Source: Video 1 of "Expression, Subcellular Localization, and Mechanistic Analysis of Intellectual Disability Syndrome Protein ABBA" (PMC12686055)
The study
The authors examine where ABBA (MTSS2), an I-BAR domain protein that binds membrane and actin, is found in brain cells and how it acts in dendritic spine formation.

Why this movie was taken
To follow ABBA live in a cultured rat hippocampal neuron (transfected at about 14 days in vitro) overexpressing GFP-ABBA. Three panels show the same dendritic segment: left, GFP-ABBA (green); middle, RFP-LifeAct, reporting filamentous actin (magenta; the related figure legend instead says mCherry-actin); right, merge, whitish where both overlap. Live confocal imaging at 37 °C. No treatment is stated for Video 1. Frame interval and scale are not given for the movie.

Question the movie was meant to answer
Where is ABBA along the dendrite over time, and how does its distribution relate to filamentous actin and to any changes in dendrite shape?

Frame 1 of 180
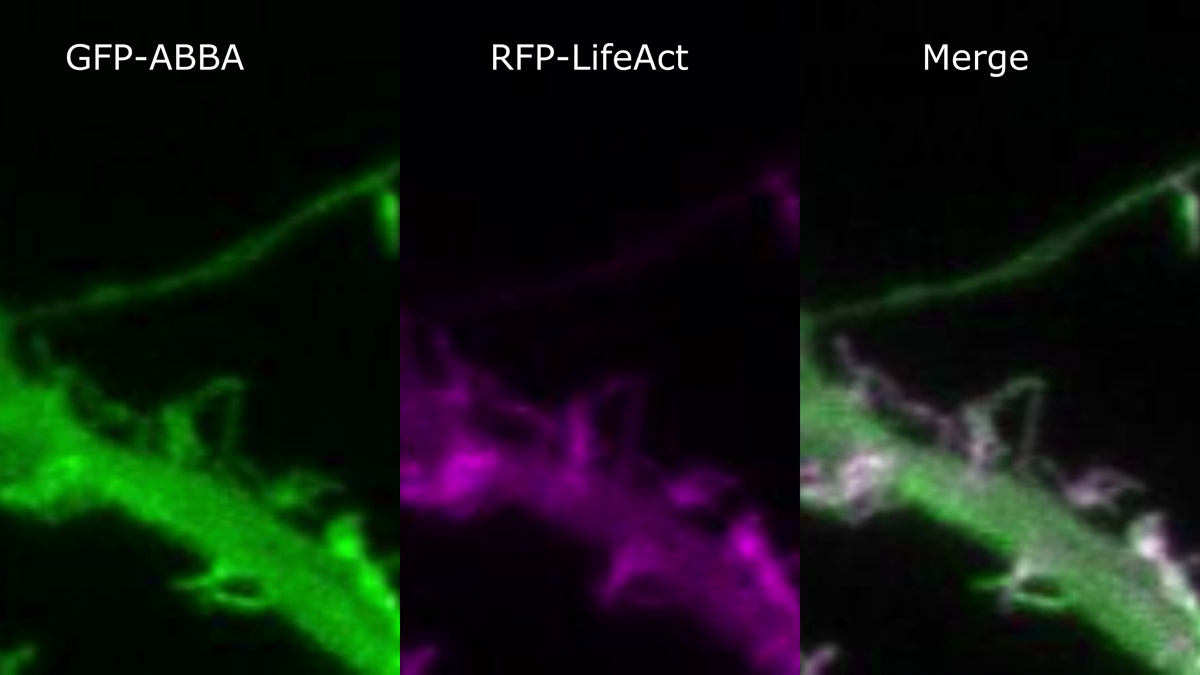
This stretch of hippocampal dendrite is covered in thin, irregular, actin-rich protrusions, and GFP-ABBA is present both in them and throughout the shaft. Around two weeks in culture, such neurons are typically making synapses, and dendritic filopodia can be precursors of spines. Actin polymerisation pushes the membrane outward while turnover and contraction pull it back. ABBA's I-BAR domain is known to bind negatively curved membrane, such as the inner face of a protrusion, and its WH2 motif binds actin monomers (PMC8716821), so it could link membrane shape to actin assembly.

LifeAct is faint in the shaft and concentrates in the protrusions and in patches along the dendrite's edges, as expected if filaments are densest there. ABBA is strong in the shaft, probably in part a soluble overexpressed pool that scales with thickness, yet the filopodia, some bent or looped, also carry it, and the two markers overlap best there and in the bright edge clumps. Along most of its visible length a slender neurite nearby contains ABBA but little LifeAct, about half as much relative to ABBA as the shaft, so ABBA's presence does not simply track filament density. The exception is a short branch at the neurite's far end, which carries both.

One frame cannot show which protrusions are growing, or whether ABBA arrives before, with or after actin; the movie can test that. Overexpression itself may also contribute to the elaborate shapes.

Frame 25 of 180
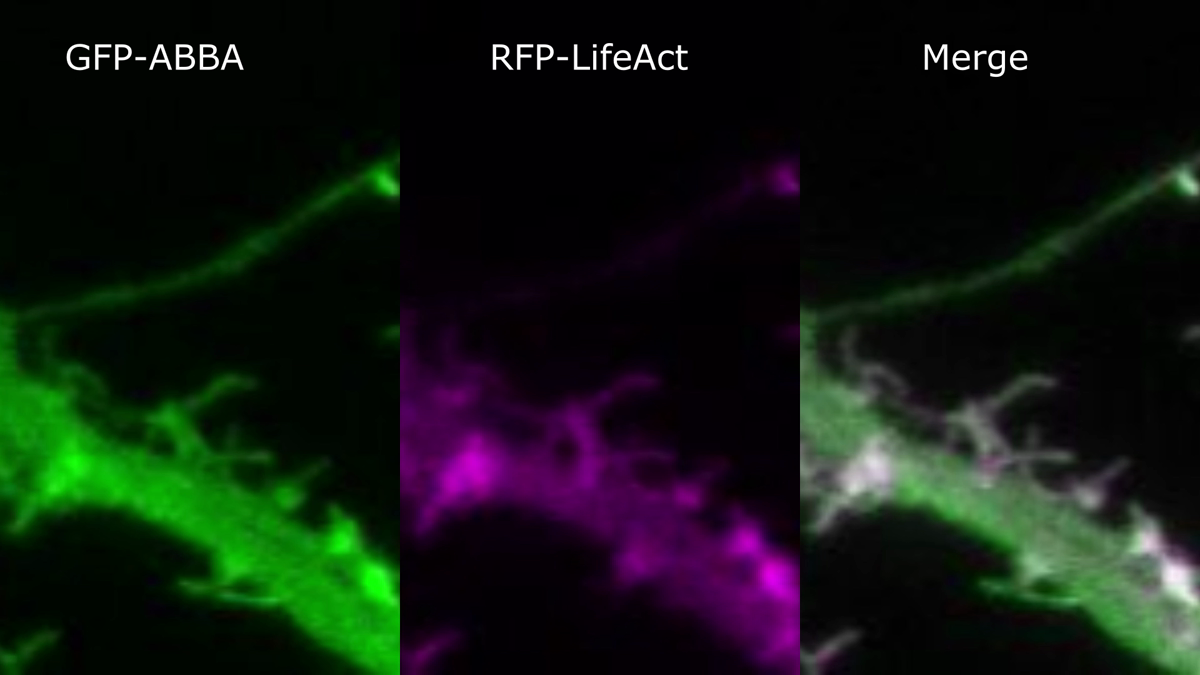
The dendrite's filopodia are remodelling rapidly while its shaft holds its shape, as expected if actin turnover is local to the protrusions. On the upper side, the looped protrusion opens: its descending arm separates from the rest, and a branched filopodium remains, while a new thin process appears lower down, lying nearly parallel to the shaft. Retraction and regrowth, or one arm simply swinging out of focus, could each explain this. ABBA and LifeAct both label the rearranged branches, so ABBA stays with the actin-rich protrusions as they change shape.

The upstream clump on the lower side already acts as a source of growth: it gains ABBA around its LifeAct core and pushes out a short, tapered spike of both markers, which by frame 25 leans upstream. Local polymerisation at the clump probably drives it.

The two markers also part company. Farther along that side, the loop flattens into slender prongs where LifeAct falls to about half its starting ratio to ABBA, perhaps because ABBA is held by the curved membrane, or fills the cytoplasm, after filaments thin out. Each distinct image is held for six frames, so only five time points have passed and the sampling is too coarse to say which protein moves first.

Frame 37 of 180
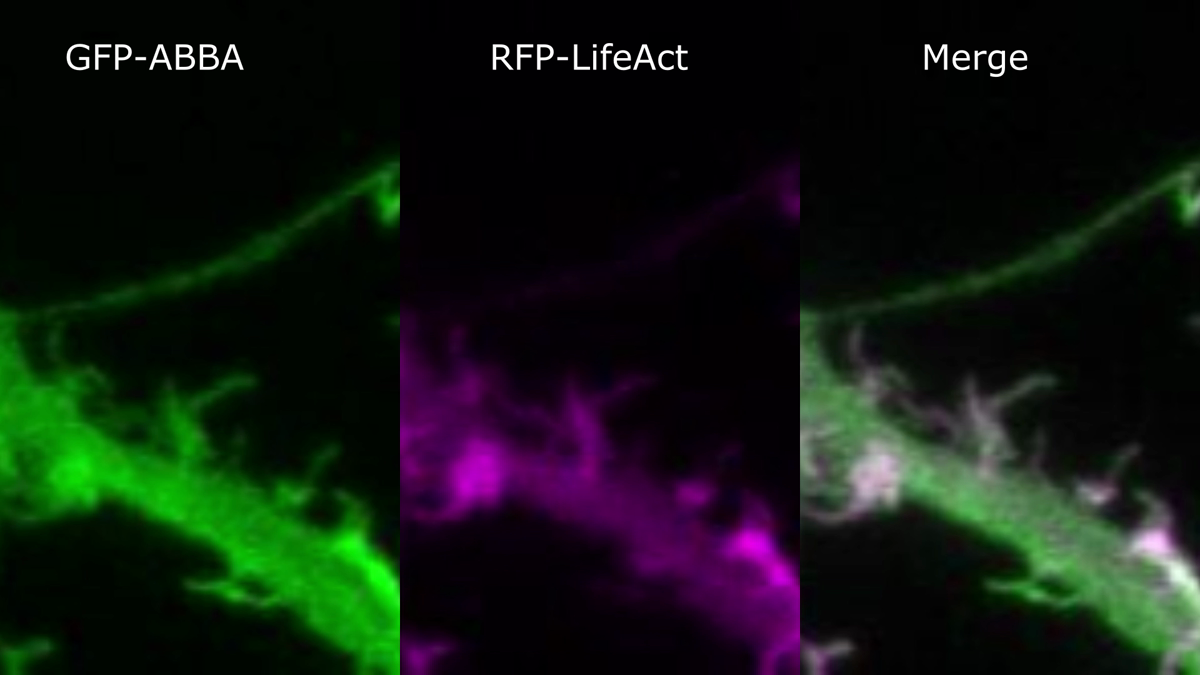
The filopodia keep reshaping by sprouting and losing arms, while a few actin-rich sites at their bases persist. On the branched filopodium the long outer arm holds, but a side arm extends upstream and is then replaced by an upright spike, and the thin process lying parallel to the shaft largely disappears. Farther along, a filopodium briefly arches from the edge clump toward a neighbouring knob, then the arch opens. The upstream clump's spike curls and then draws back against the clump's edge, leaving the core behind. Polymerisation and disassembly within each arm probably drive this, though bending or leaving the focal plane could contribute.

ABBA is present in the new arms as soon as they are visible, so no delay relative to LifeAct can be resolved. The two patches at the downstream edge stay separate, but the one nearer the knob gains about a fifth in LifeAct while its neighbour dims slightly, perhaps as filaments turn over independently at each. Both are also ABBA-rich. On the lower side, the LifeAct patch at the base of the prongs fades while ABBA stays in them, strengthening the earlier hint that ABBA can remain where filaments thin; soluble ABBA could explain that too.

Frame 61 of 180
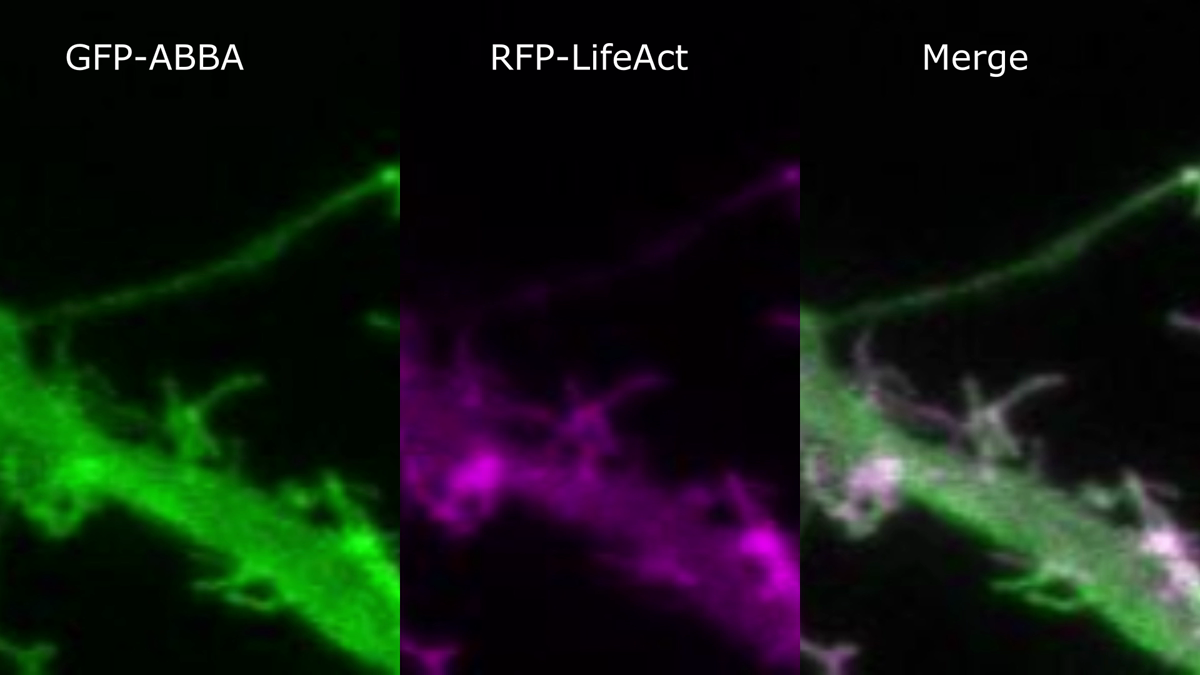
The edge clumps again act as sources of new protrusions, which fits the idea of local filament reservoirs. Downstream, the straight filopodium beside the knob is lost, the neighbouring clump raises a spike, and this becomes a small crown of branched, looped processes carrying both markers. The upstream clump on the lower side also loosens, from a compact patch into curled processes around a still-bright LifeAct core. Branched nucleation and filament bundling could both contribute.

Near where the slender neurite meets the dendrite, a filopodium carrying both markers, whose tip had ended just short of the neurite, lengthens and reaches it by frame 55. Dendritic filopodia are known to sample for axon partners (PMC9998662), but overlap in one plane does not prove contact, and this neurite is not identified as an axon.

The branched filopodium keeps its outer arm while its base rearranges, and a thin upright process beside it appears and soon shortens away. The lower prongs curve into a loop again and LifeAct partly returns at their base, so the earlier fading was reversible; ABBA was present throughout.

The opposite mismatch is clear in a thin strand running toward the branched filopodium, which is LifeAct-rich and ABBA-poor. Upper-edge processes have in fact held more LifeAct per ABBA than the shaft since the first frame, and the lower prongs less. Filaments therefore need not carry matching ABBA, perhaps because membrane curvature or cytoplasmic volume differs.

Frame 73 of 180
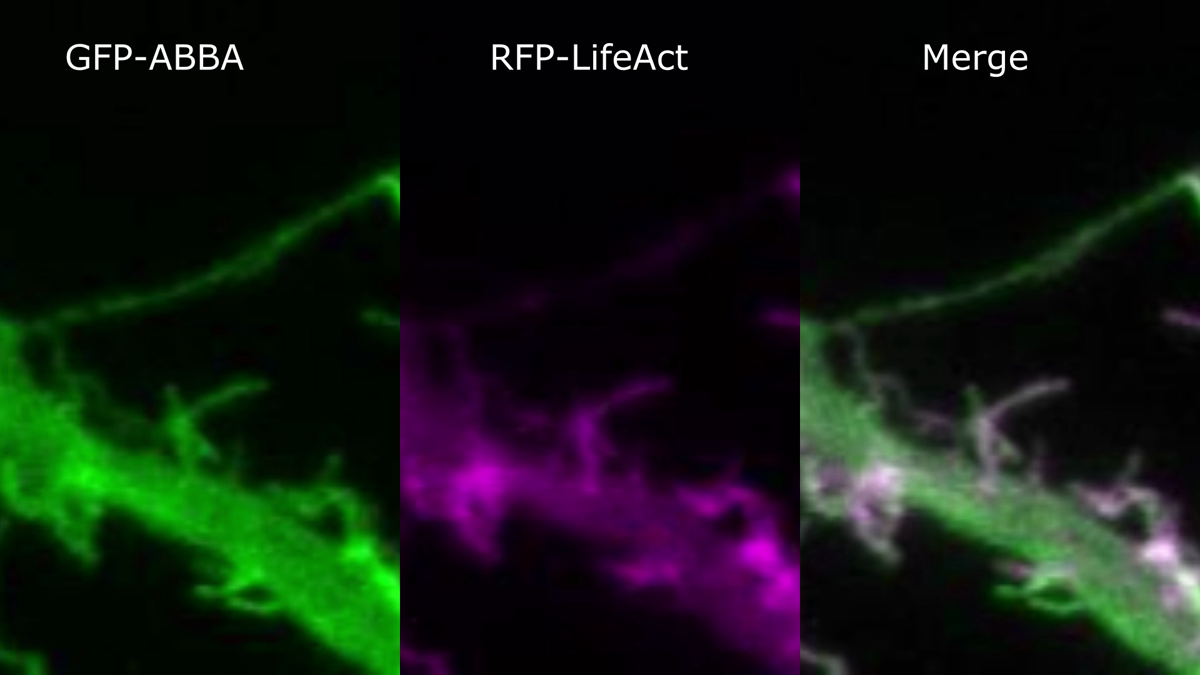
The dendrite keeps its actin-rich sites but redistributes filaments among their protrusions, so ABBA and LifeAct match only in part. On the branched filopodium, LifeAct simplifies into a stalk and the persistent outer arm, while the short upright spike keeps ABBA but loses much of its LifeAct. The LifeAct-rich strand leading to it also fades, although the upper edge as a whole still holds more LifeAct per ABBA than the shaft.

Downstream, the separate knob and spike rearrange into an arch topped by a small spike, with both markers following the new outline. The arms may have bent together or grown, and actual membrane fusion cannot be judged here.

The upstream clump on the lower side briefly extends a LifeAct wedge along the shaft, without a matching rise in ABBA, then gathers again with a downward prong carrying both markers. A weaker wedge appeared at the same place around frame 43, so this is probably a recurring, short-lived filament bundle at the shaft's edge; each time it is seen in a single distinct image. ABBA therefore seems to follow protrusion shape or volume more steadily than filament density.

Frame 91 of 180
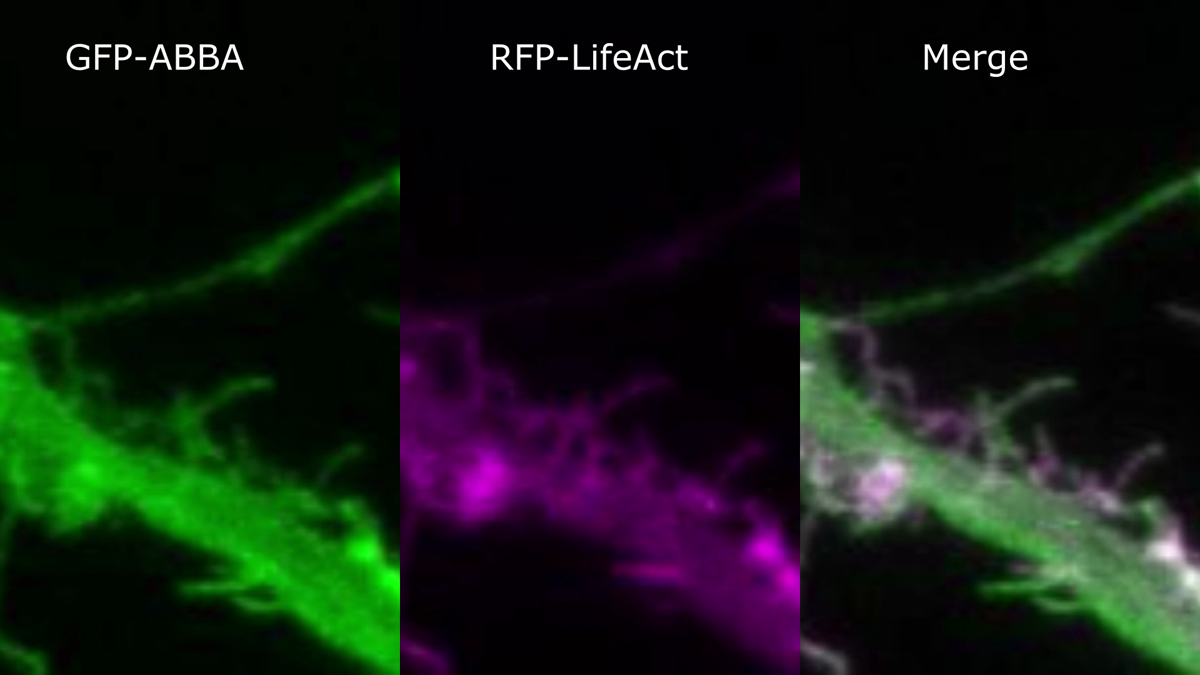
The dendrite breaks up some of its larger protrusions into finer ones while concentrating filaments in an older edge patch. The branched filopodium keeps its outer arm, but its upright spike disappears and its stalk gives way to a mesh of thin LifeAct strands, probably through local disassembly and renewed nucleation. Downstream, the small spike lengthens and tilts before the arch beneath it breaks up, so these parts can remodel separately. The upstream clump on the lower side pulls in its downward prong and rounds into a compact, LifeAct-rich patch with only modest ABBA enrichment, perhaps by contraction or filament consolidation.

The filopodium that reached the slender neurite stays there and its LifeAct now bends along the neurite's near side back to the dendrite, outlining a closed loop. Its survival over several images, while neighbours are rebuilt, would fit stabilisation by adhesion, though no adhesion marker is present.

Many fine strands on the upper edge are LifeAct-rich but ABBA-poor, and the mismatch there is now the strongest so far, nearly twice the shaft's LifeAct-to-ABBA ratio. Curvature alone would predict strong ABBA there, so cytoplasmic volume probably contributes. On the lower side, ABBA fills a longer, straighter prong while LifeAct lies mainly near its base: the opposite mismatch persists.

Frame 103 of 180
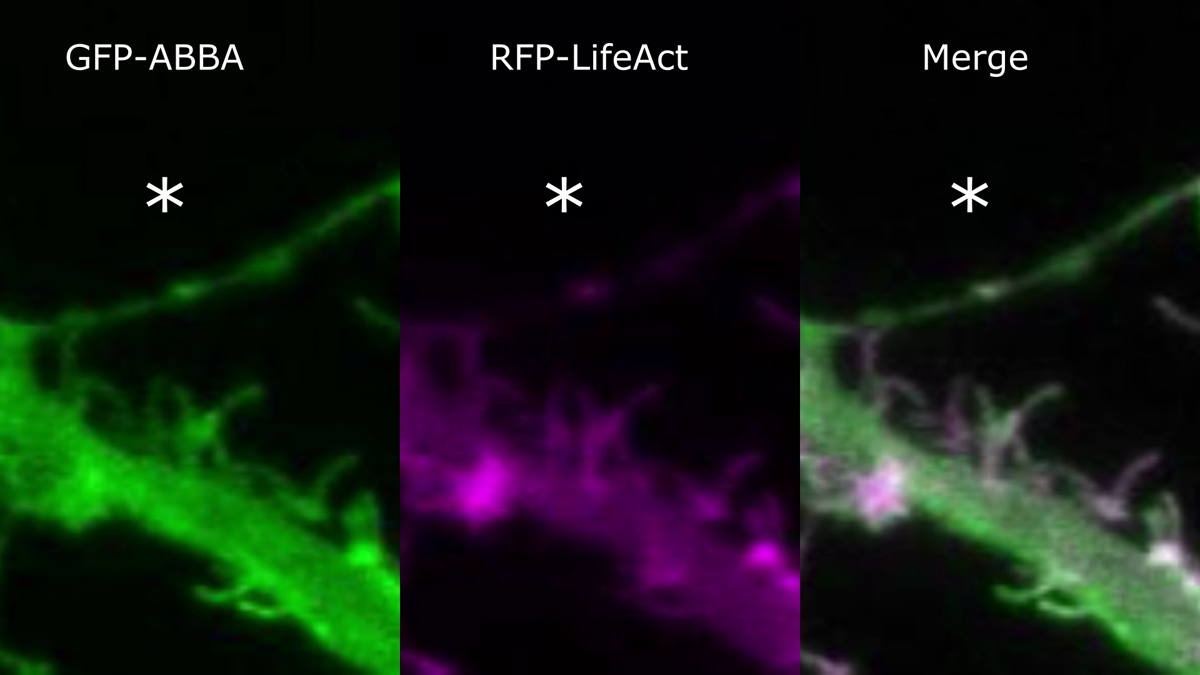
The slender neurite, until now rich in ABBA but poor in LifeAct along this stretch, assembles a local actin spot, and ABBA concentrates there too. Both markers are visible in the spot at its first appearance and it then enlarges nearly in place, which favours local assembly over a passing cargo. In developing sensory axons, transient actin patches are precursors of filopodia, though only some produce one (PMC8899016); no protrusion is visible here yet, and a small swelling would also raise ABBA. The asterisk that appears nearby just before the spot probably flags this site rather than a treatment: a companion movie uses the same mark beside a growing protrusion, and the drug movie names its drug in words.

On the dendrite, the fine LifeAct mesh first gathers into two upright struts, probably by bundling, with much more ABBA in the one carrying the outer arm. The struts then rearrange into a Y-shaped base with ABBA strongest at its junction. Downstream, an ABBA-rich loop rises from the bright edge patch. The upstream clump gains both markers, its LifeAct excess over the shaft rising by about a third, so its rounding is followed by real accumulation. The lower prongs lose their LifeAct bar yet keep ABBA as they curl, so ABBA again outlasts dense filaments.

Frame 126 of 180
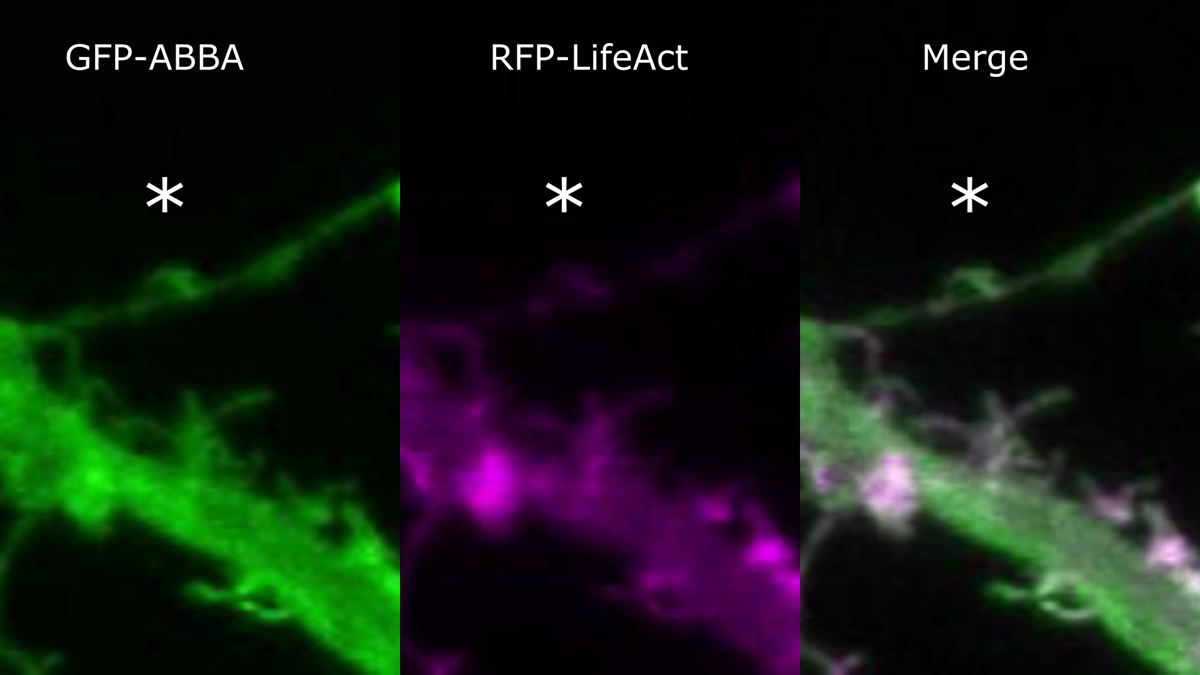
The slender neurite's actin spot turns into a protrusion site, supporting the local assembly proposed at frame 103. A short upright process carrying both markers rises from the spot, pointing away from the dendrite; a second appears beside it, nearer to where the neurite meets the dendrite, and the pair is then replaced by a low arch against the neurite. The tips may have bent together, or a thin membrane veil with a bright rim may have spread between them. From the single process to the arch, peak LifeAct falls by about half but peak ABBA by only a fifth, so ABBA remains clear along the arch as LifeAct becomes a faint outline. This fits binding to curved membrane, although added cytoplasm would also raise ABBA.

On the dendrite, the LifeAct-rich, ABBA-poor strut beside the branched filopodium forms a brief cross and then disappears, while the ABBA-containing outer arm persists. Downstream, a LifeAct-rich spike collapses into its edge patch, probably through filament disassembly. The lower prongs close into a loop where LifeAct returns, so their filament loss was again reversible.

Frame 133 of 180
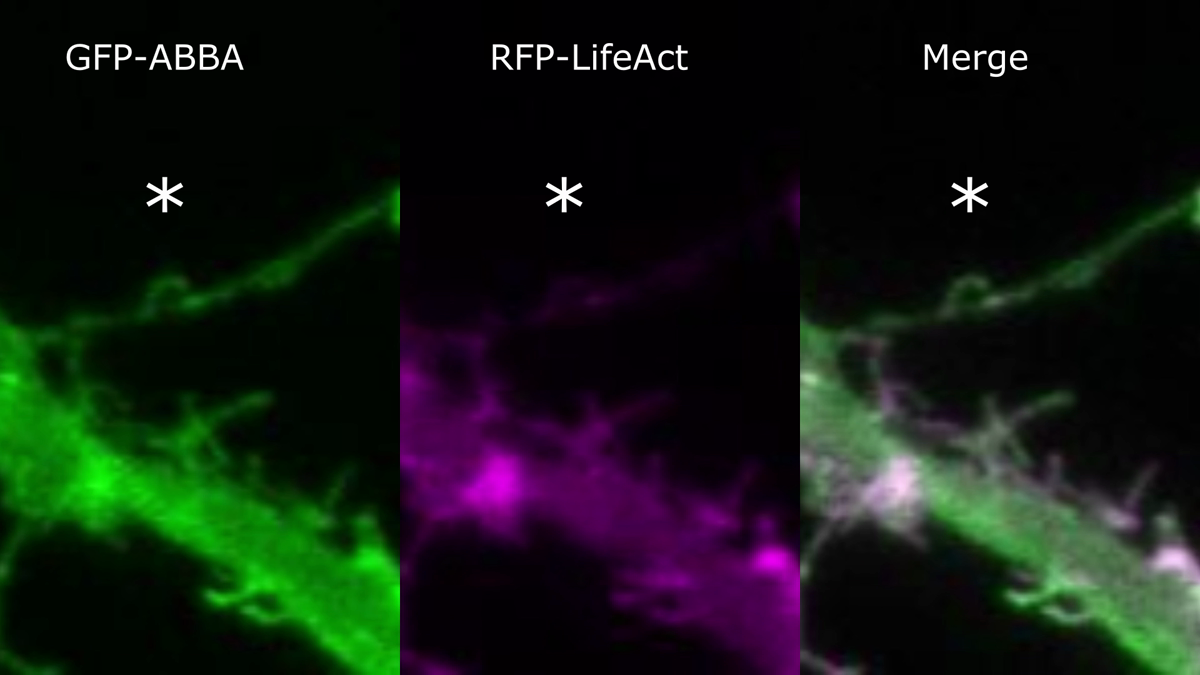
The slender neurite keeps its protrusion site active but has not settled on a stable protrusion. The low arch is lost, leaving a short upright stub nearer the neurite's junction with the dendrite and a compact spot in the neurite, both carrying ABBA and LifeAct. A small, nearly closed loop then forms at the stub, with clear ABBA along its outline and only faint LifeAct. Filaments probably disassembled and reassembled locally, letting a thin process bend over. The loop's dark centre makes the veil I suggested at frame 126 less likely, although a very thin sheet could be too dim to see.

On the dendrite, a downstream edge patch raises a spike containing both markers, which persists and straightens, probably by polymerisation and bundling. The lower loop opens into two prongs that then curl, and LifeAct now runs along much of the longer prong, leaving mainly its tip poor in filaments. Filaments can therefore refill an ABBA-containing process that held few of them at frame 103, so ABBA may mark a lasting membrane process that actin repeatedly re-enters. The upstream clump keeps its bright LifeAct core, with only a slight loss around it.

